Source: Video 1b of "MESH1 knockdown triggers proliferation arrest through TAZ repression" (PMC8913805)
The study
The authors work with human cancer cell lines and ask what the enzyme MESH1, a cytosolic NADPH phosphatase related to a bacterial stress-response enzyme, does in these cells. They lower its level with siRNAs or shRNAs and compare with control cells.

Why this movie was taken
It is one of three time-lapse movies (1a to 1c) that go with an image-based cell count. The cells are H1975, a human non-small cell lung cancer line, stably carrying histone H2B-mCherry, so nuclei appear red. They were transfected with either a non-targeting control siRNA or an siRNA against MESH1, then imaged in an Incucyte S3 every 8 h for 5 days after siRNA treatment. Neither the caption nor the frames say which siRNA was used in 1b, so the treatment here is unsure. Single panel, one field of 1.21 x 1.29 mm; scale bar 400 µm; the printed clock runs from 0d 0h to 5d 0h.

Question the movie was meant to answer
How does the number of labelled nuclei in the field behave over five days under this siRNA treatment, for comparison with the companion movies?

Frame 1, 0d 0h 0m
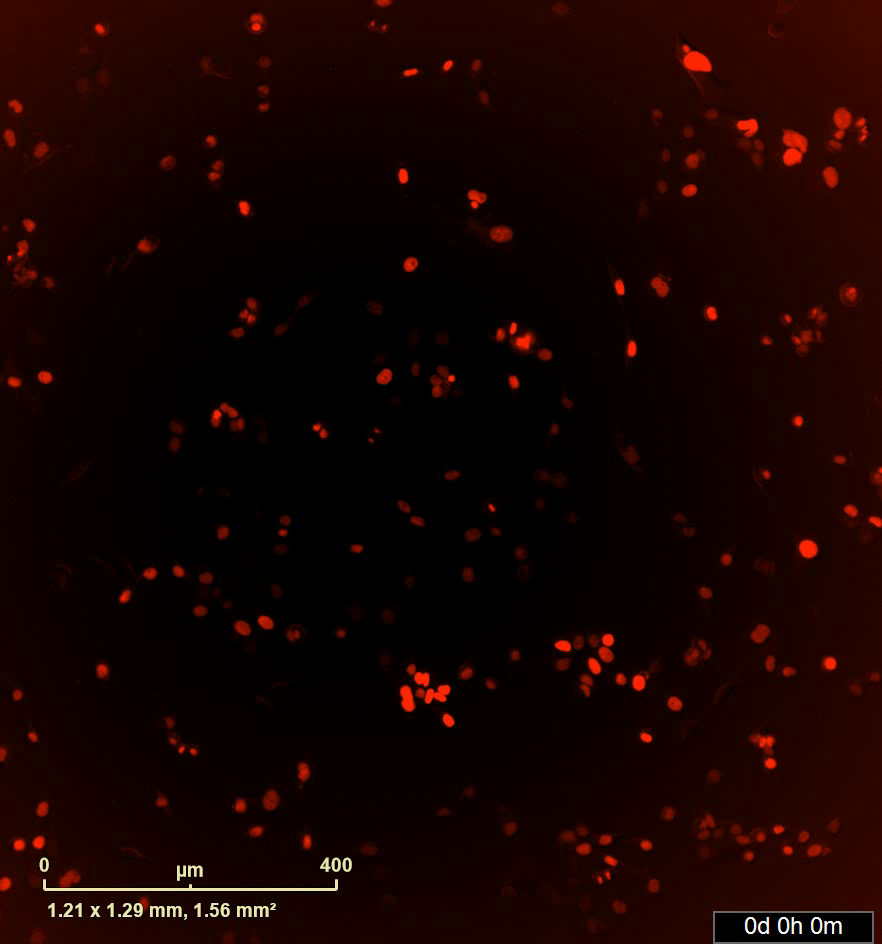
These are H1975 lung adenocarcinoma cells, whose growth is driven by mutant EGFR. Each carries H2B-mCherry, a histone built into nucleosomes, so the label marks chromatin and each intact nucleus stands for roughly one cell. Cycling cells replicate their DNA, condense it, and divide into two labelled nuclei, so the count reflects divisions minus death and detachment. MESH1 removes a phosphate from cytosolic NADPH, the reductant used for antioxidant defence and biosynthesis, and the study asks whether proliferation depends on it. An siRNA destroys the mRNA, but existing protein must then decay, so any effect would probably lag. Which siRNA these cells received is unknown.

The population starts sparse: roughly two hundred nuclei lie as singles, pairs and small clusters, with ample free substrate, so crowding should not yet limit division. Most nuclei are smooth ovals, consistent with interphase. H2B-mCherry varies widely between cells, probably through differing expression; the tight bright clusters may be sister cells or cells that settled together. A few nuclei are compact, bar-like or fragmented, which could mean mitosis or death; one frame cannot separate these. The faintest nuclei could escape a count, especially against the brighter background haze near the edges.

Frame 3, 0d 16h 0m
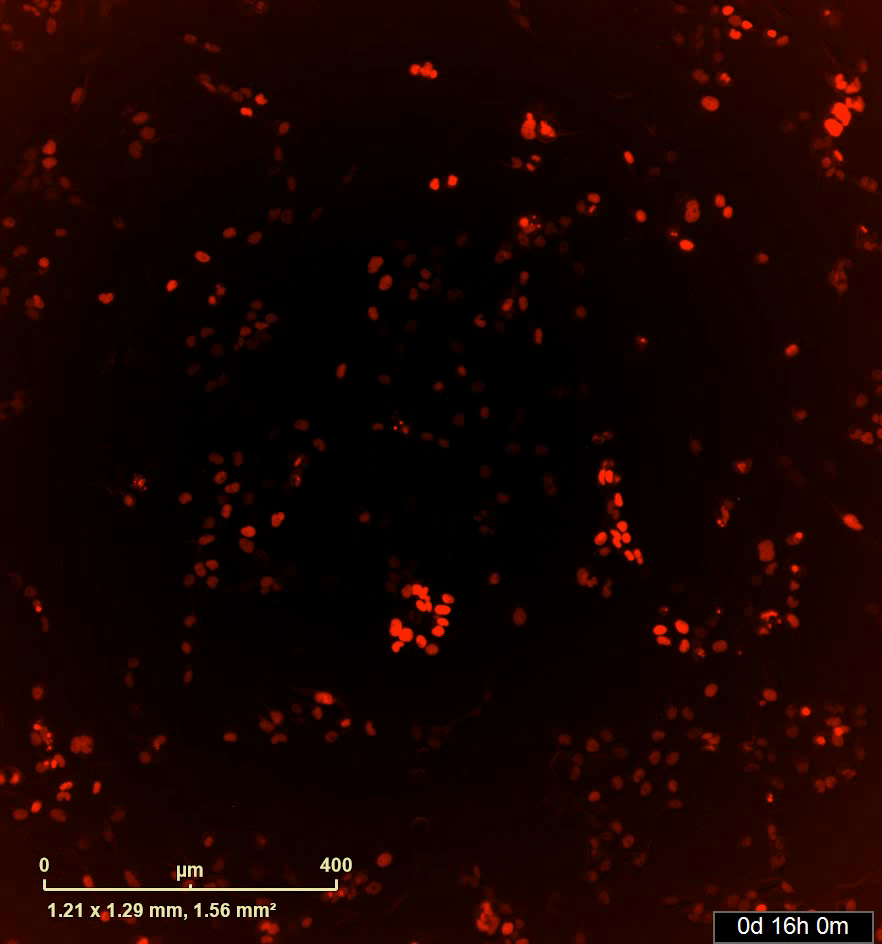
The cells are now proliferating and migrating. Labelled nuclei have risen from roughly 245 to 365, and by about 1.4-fold within the area shared by the two frames, so divisions clearly outpace losses even though faint nuclei keep any count approximate. An isolated bright nucleus stays single at 8 h, then a close, equally bright pair lies in its place at 16 h, as expected for daughters that inherited the same H2B-mCherry level. The largest bright group has likewise become a bigger ring-like colony that is mostly uniformly bright, favouring a clonal origin over chance settling.

A neighbouring bright cluster first draws into a compact group and then stretches into a chain over 100 µm long, with a separate quartet beside it, so cell-cell contacts permit movement. The whole field also moved by about 115 µm between 0 h and 16 h, so the displacement of these clusters as a whole is not migration. Several nuclei are speckled or fragmented, probably from apoptosis, so some death accompanies growth. No growth arrest is evident yet, but this cannot identify the siRNA: MESH1 protein could still be decaying, and early death also follows transfection stress.

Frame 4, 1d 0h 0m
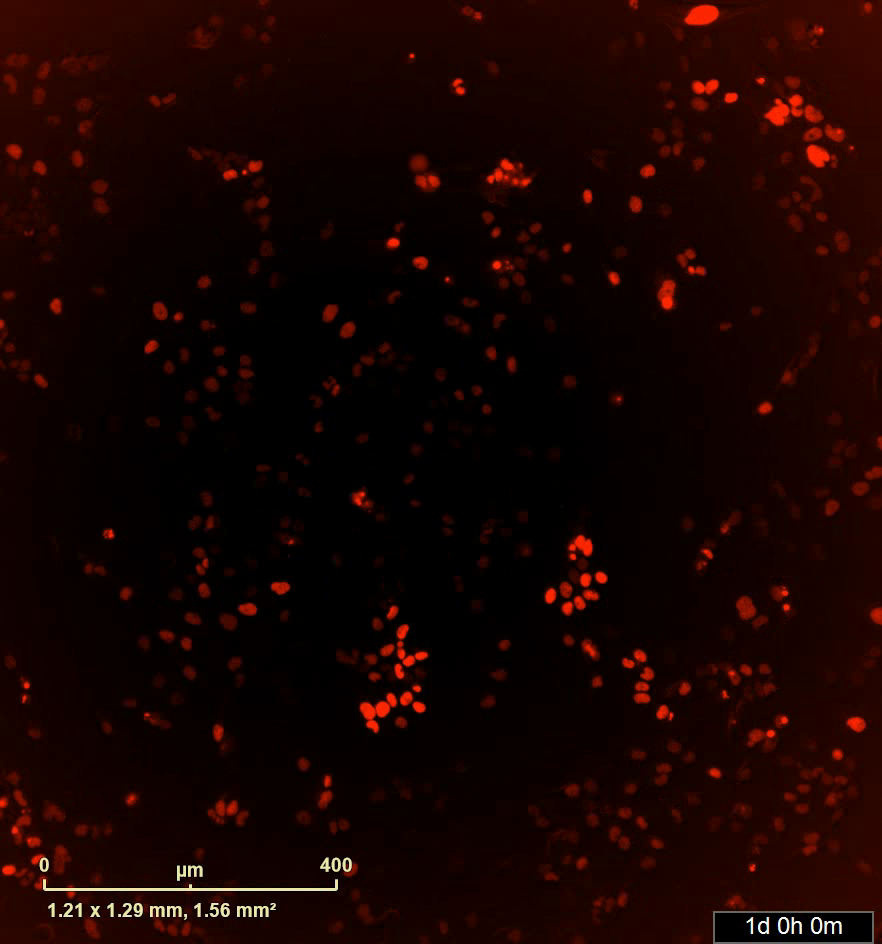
The cells are still proliferating and rearranging locally, with no sign of net arrest at one day. Nuclei now number roughly 400, and the area shared between frames has gained about 15% in 8 h, so the rise is not produced by cells crossing the field edge. Well-separated nuclei all moved the same way by about 85 µm, too uniformly for migration, so this is a shift of the field.

Relative to one another, cells do move: the ring-like colony opens into an elongated group nearly twice as long, probably as cells loosen contacts and crawl onto free substrate, while the neighbouring chain draws together. A quartet beside it becomes a curved row of five similarly bright nuclei, consistent with one division or a neighbour joining. One large, lobed nucleus persists, possibly polyploid after failed division. Speckled, clumped nuclei also remain, suggesting continuing death. Any siRNA effect on division is not yet distinguishable.

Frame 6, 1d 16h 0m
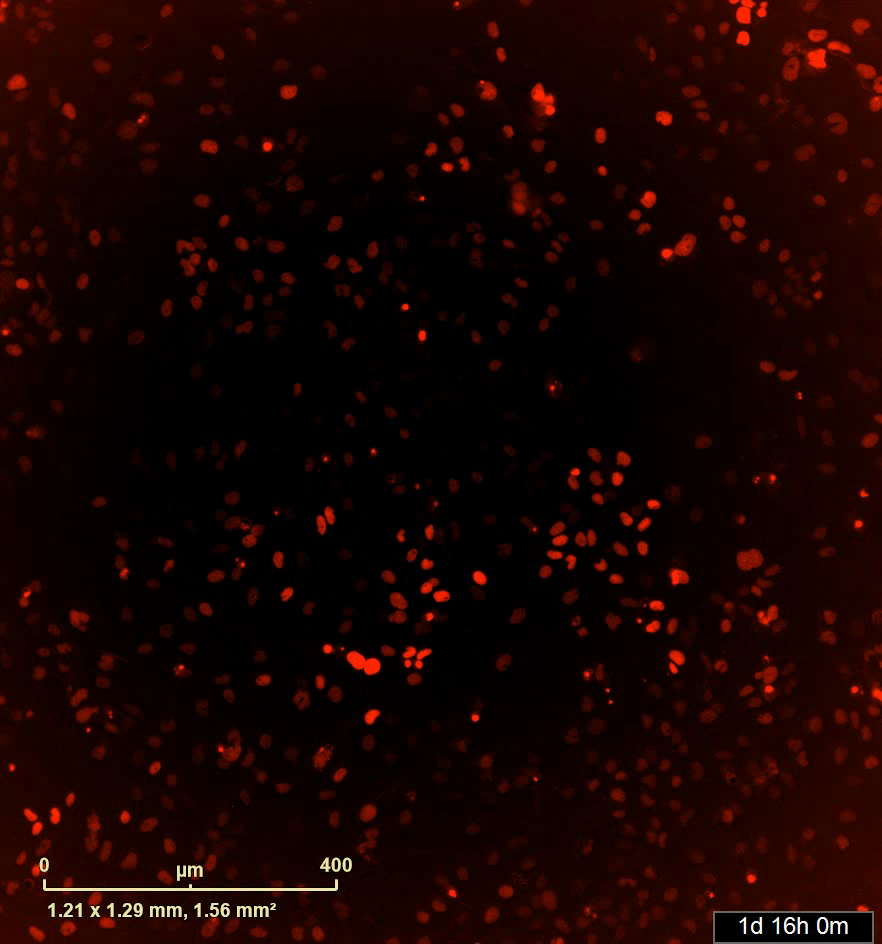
The population is still in clear net growth: nuclei have risen from roughly 400 to 550 over 16 h, and the area shared between frames has gained about a quarter, so edge crossing during a field shift of about 85 µm does not explain it. The brighter colony shows where gains arise, because its dozen or so nuclei become about twenty by 8 h, crowded and smaller, as expected of recent daughters. By 16 h they have enlarged and spread over a wider area with little further gain, suggesting a burst of divisions followed by interphase growth and migration.

In the neighbouring colony, two adjacent nuclei become four small compact bodies, probably near-synchronous sister divisions, although fragmentation is possible. Two very large nuclei beside them, and the lobed one, stay undivided, so cycling is uneven. A small, intensely bright nucleus remains condensed across 8 h, too long for ordinary mitosis, which favours death. Loss is scattered, and nothing yet shows general arrest or identifies the siRNA.

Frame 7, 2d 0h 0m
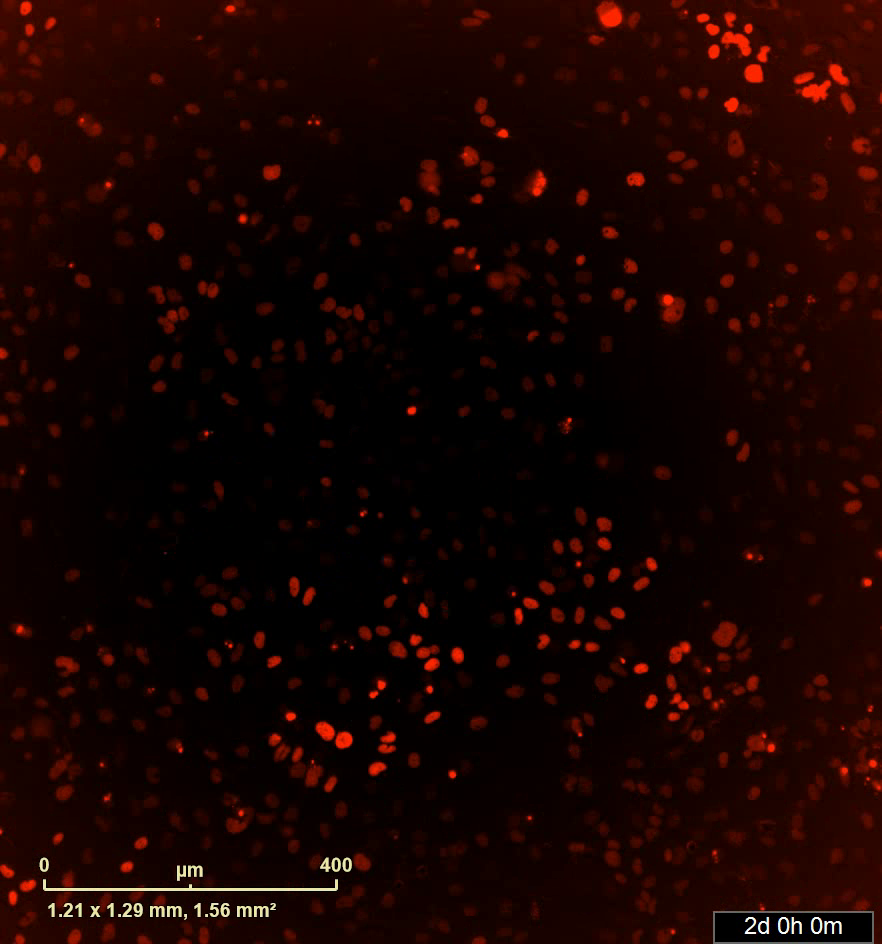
The population is mostly in interphase growth and spreading over this interval, with little clear gain in number. The brighter colony still holds about twenty nuclei, but they lie farther apart as evenly labelled ovals, so its earlier burst of divisions has not been followed by another round; 16 h without one is unremarkable if the cycle lasts a day or more. The whole field has moved about 100 µm, so the bright cluster now fully visible near one edge came into view and is not new growth.

The four small bodies I read as probable sister divisions are weakened as evidence: only two notched nuclei clearly remain there, with two compact bodies some distance away, so fragmentation of one cell is possible. The two very large nuclei beside them and the lobed one remain undivided, supporting slow or failed cycling. Condensed and speckled nuclei persist, consistent with scattered apoptosis. Neither sustained arrest nor the siRNA's identity can be inferred yet.

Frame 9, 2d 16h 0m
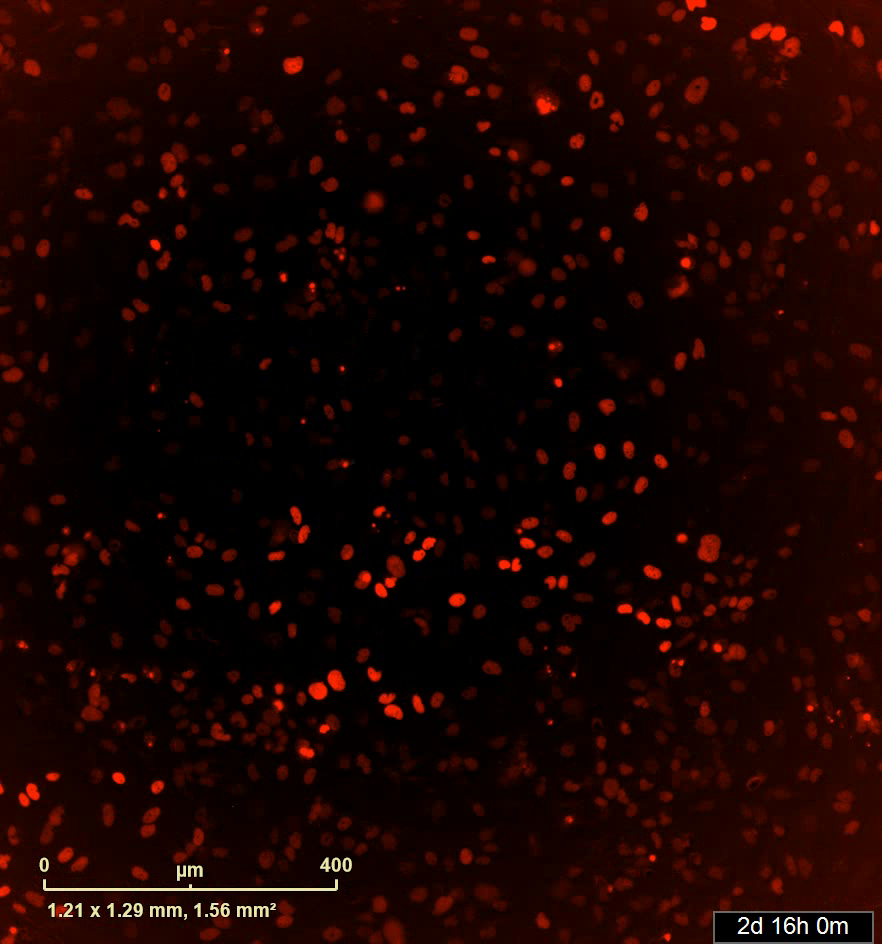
The population is growing again overall while the brighter colony only spreads. Nuclei in the area shared between frames rise by about a fifth over 16 h, mostly dim cells outside that colony, despite a field shift of about 100 µm that cropped out most of one bright cluster. The brighter colony still holds about twenty intact nuclei, roughly its number since the burst of divisions more than a day ago, while covering a wider area. Two close pairs there could pass for new sisters, but their nuclei were already present and have merely drawn together. A pause this long suggests slow cycling, from lengthened interphase or crowding, though slow cycles can occur in untreated lines.

The two giant nuclei and the lobed one remain undivided. The lobed nucleus has kept growing, to roughly 1,000 µm² from about 480 µm² at the start, and its total H2B-mCherry signal has more than doubled, so it is probably replicating DNA without dividing.

Below the colony, a dim nucleus with a bright spot gave way to scattered fragments, consistent with apoptosis. Near the giants, three intact, rounded or notched nuclei now occupy the place of the four small bodies, beside a fourth that was already there. That fits at least one sister division better than fragmentation of a single cell. Slowing in one colony cannot identify the siRNA.

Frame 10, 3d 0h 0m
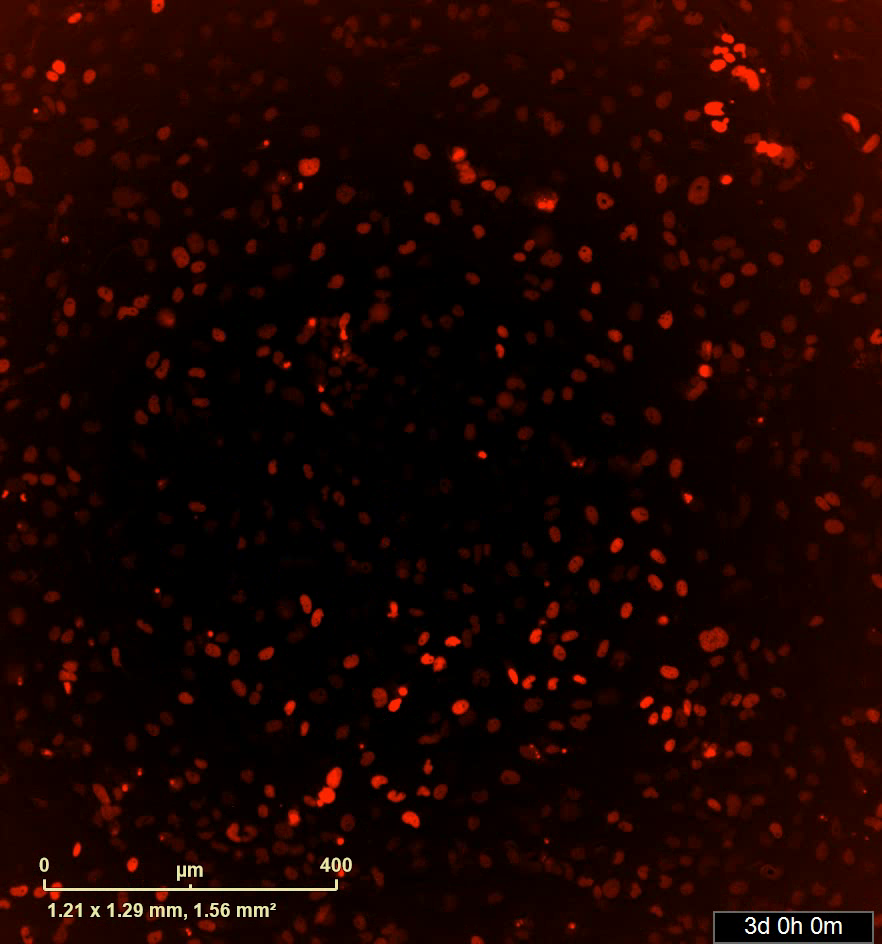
The brighter colony is still spreading without clear division, and the population as a whole shows no net gain over these 8 h. The bright row at the colony's side, toward the lobed nucleus, can be matched one-to-one: its five nuclei were already present and have only drawn closer, so nothing there has divided. The two close pairs have opened into a row of four without adding nuclei, which supports my reading that cells shuffle there rather than multiply. Near the giants, an extra small, irregular nucleus could be a daughter or a shrinking, dying cell. The giants have moved into contact and, like the lobed cell, remain undivided, so they are probably outside the normal cycle.

Apoptosis probably continues: one bright nucleus is now granular, and another has stayed condensed. A field shift of about 130 µm brought a bright cluster back into view and cropped others, but the area common to both frames also stays level. Such a short pause need not mean arrest.

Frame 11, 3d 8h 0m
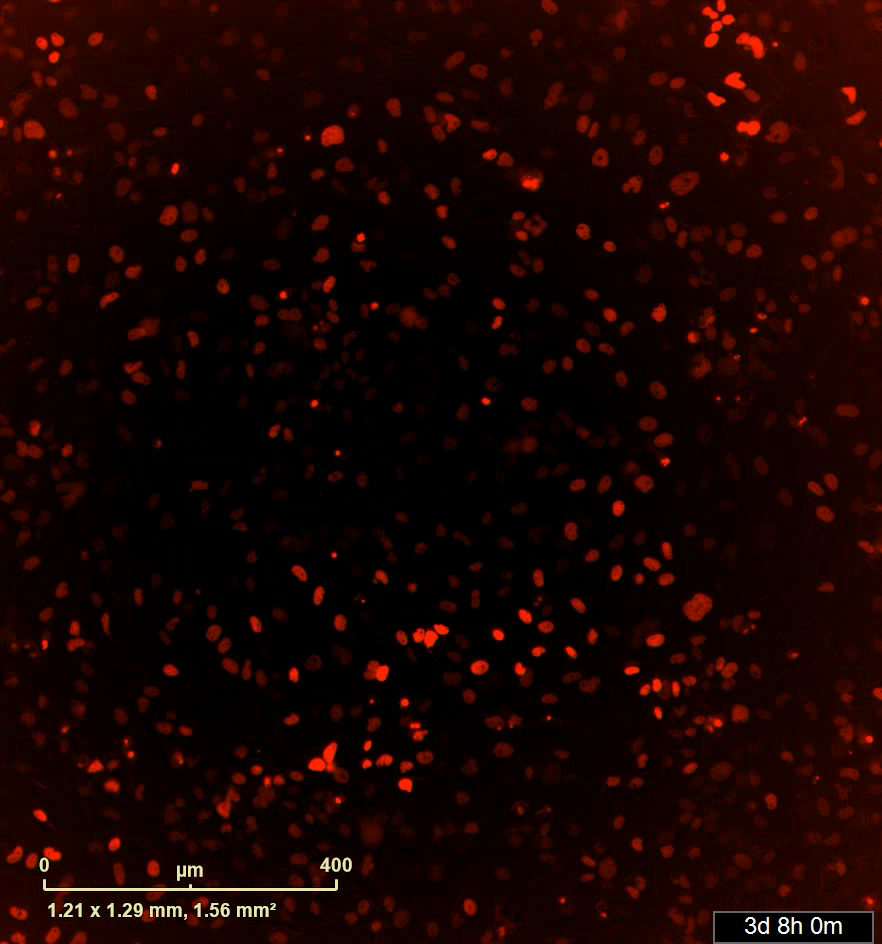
Death and division remain balanced in most of the field, while the group around the giants begins to gain. Near the giants, one notched nucleus appears replaced by two small, equally bright nuclei about 25 µm apart, most simply sisters. A neighbouring irregular nucleus has also become two pieces, but their uneven shape could mean fragmentation. Most nuclei across the brighter colony can be matched one-to-one after a field shift of about 40 µm, so its cells mainly migrate. The giants and the lobed nucleus remain undivided.

Losses continue at a similar level. In the cell group on the far side of the colony from the giants, dim nuclei beside the lobed one now lie among small scattered fragments, as expected when an apoptotic nucleus breaks up. Irregular bright chromatin near the field centre has dispersed, while the granular nucleus persists, probably as a corpse not yet detached. Small compact chromatin bodies are about as common as 8 h earlier, so apoptosis is not clearly rising. The siRNA remains unidentified.

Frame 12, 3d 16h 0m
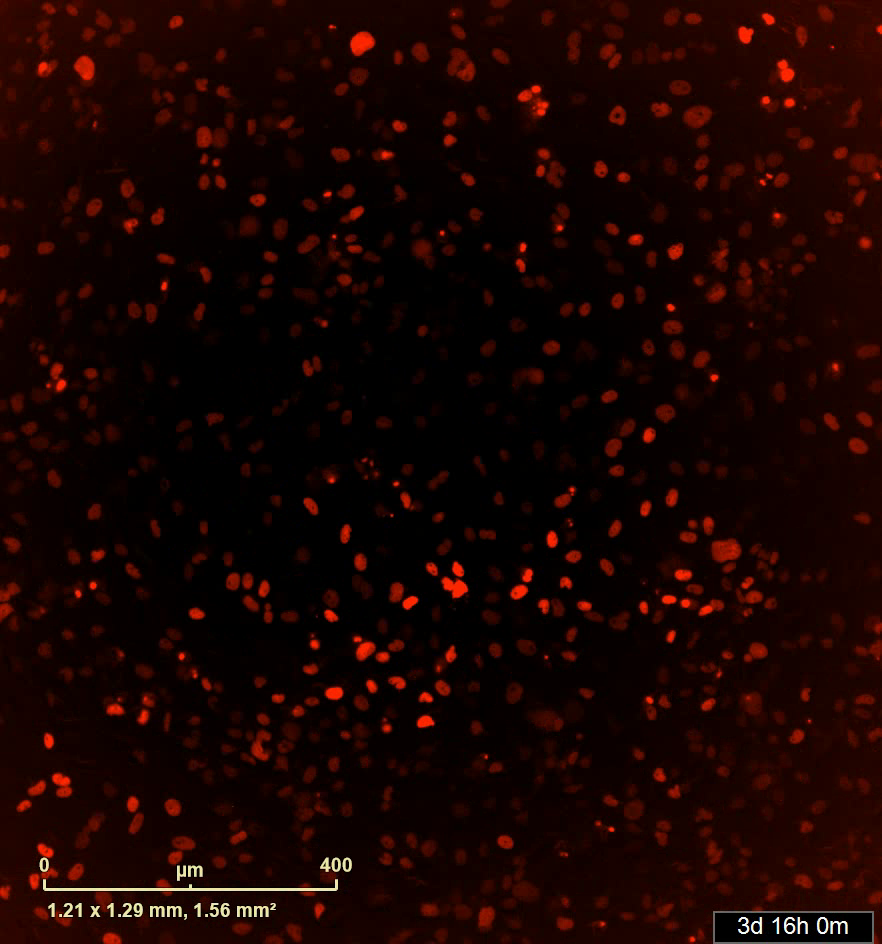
Division and death continue side by side, with little visible net gain in the brighter colony. The two small nuclei I called sisters near the giants now look like intact, fuller ovals about 40 µm apart, as expected of daughters re-entering interphase and crawling away from each other, so that division reading is strengthened. The neighbouring two-piece nucleus remains irregular, with a blurred round spot beside it, which favours fragmentation.

The giants have apparently parted, leaving two large ovals roughly 70 µm apart, so their contact was neither fusion nor division. The colony's quartet remains four, and two other bright nuclei have come into contact without adding any. The lobed nucleus is still single.

Fresh losses are probable: scattered bright fragments appear among dim nuclei near the field centre, and a smeared bright corpse is now a cluster of compact bodies, consistent with late apoptosis. A field shift of about 85 µm again prevents a secure total count, and the siRNA remains unidentified.

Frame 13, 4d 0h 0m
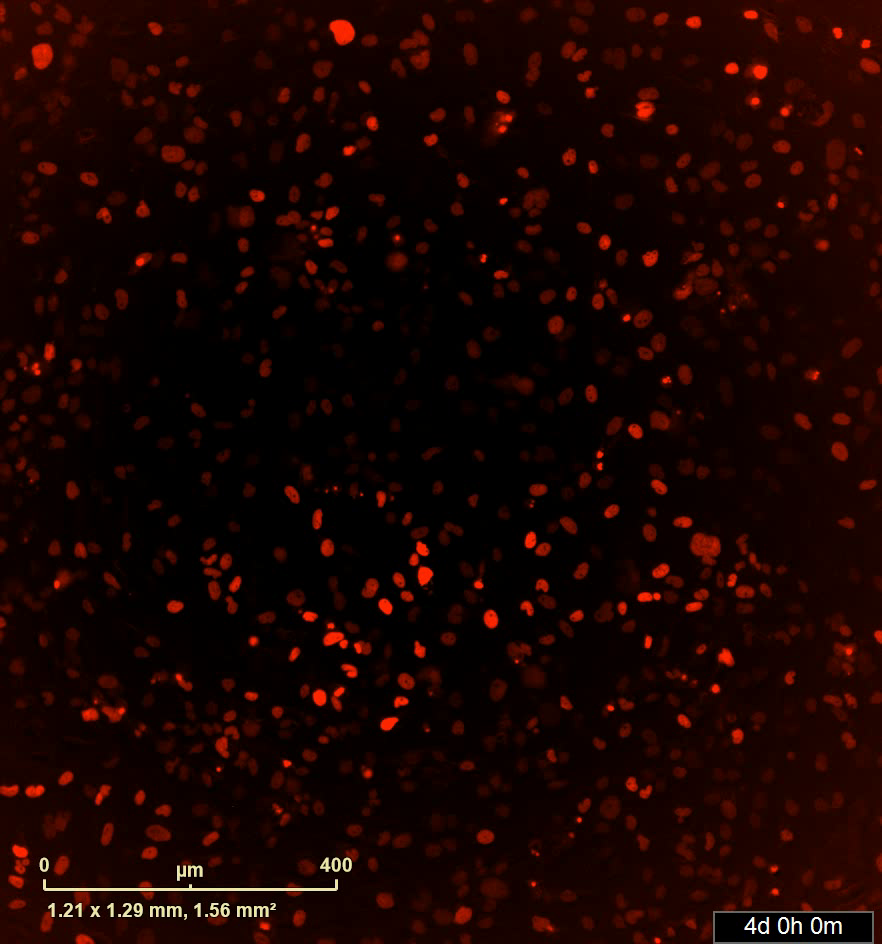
Two unusually large nuclei have condensed, while the rest of the population migrates with little net growth. A large pale oval of about 930 µm² beyond the upper side of the field's centre now appears as one intensely bright, banded, irregular mass of about half that area. Its total H2B-mCherry signal is close to that of the oval, so the same chromatin has probably compacted, as in an abnormal mitosis or the start of death. A second large oval, beyond the brighter colony and below the lobed nucleus, has shrunk from about 540 to 340 µm² with similar total signal, and could be doing either.

The field shifted only about 35 µm, so most bright nuclei can be matched: the colony's quartet has loosened, and the two nuclei that came into contact have separated to about 50 µm without obvious multiplication. One of them is now small and intensely bright, through either mitotic condensation or early death. The lobed nucleus is still single. The giants can no longer be told apart securely, because the likeliest candidates are now close to ordinary size or beside small bright bodies.

The scattered fragments near the centre have thinned to a few specks, as expected if apoptotic debris is detaching or being engulfed, while the corpse cluster persists. This mixed turnover suggests slowed growth, but not its cause or the siRNA's identity.

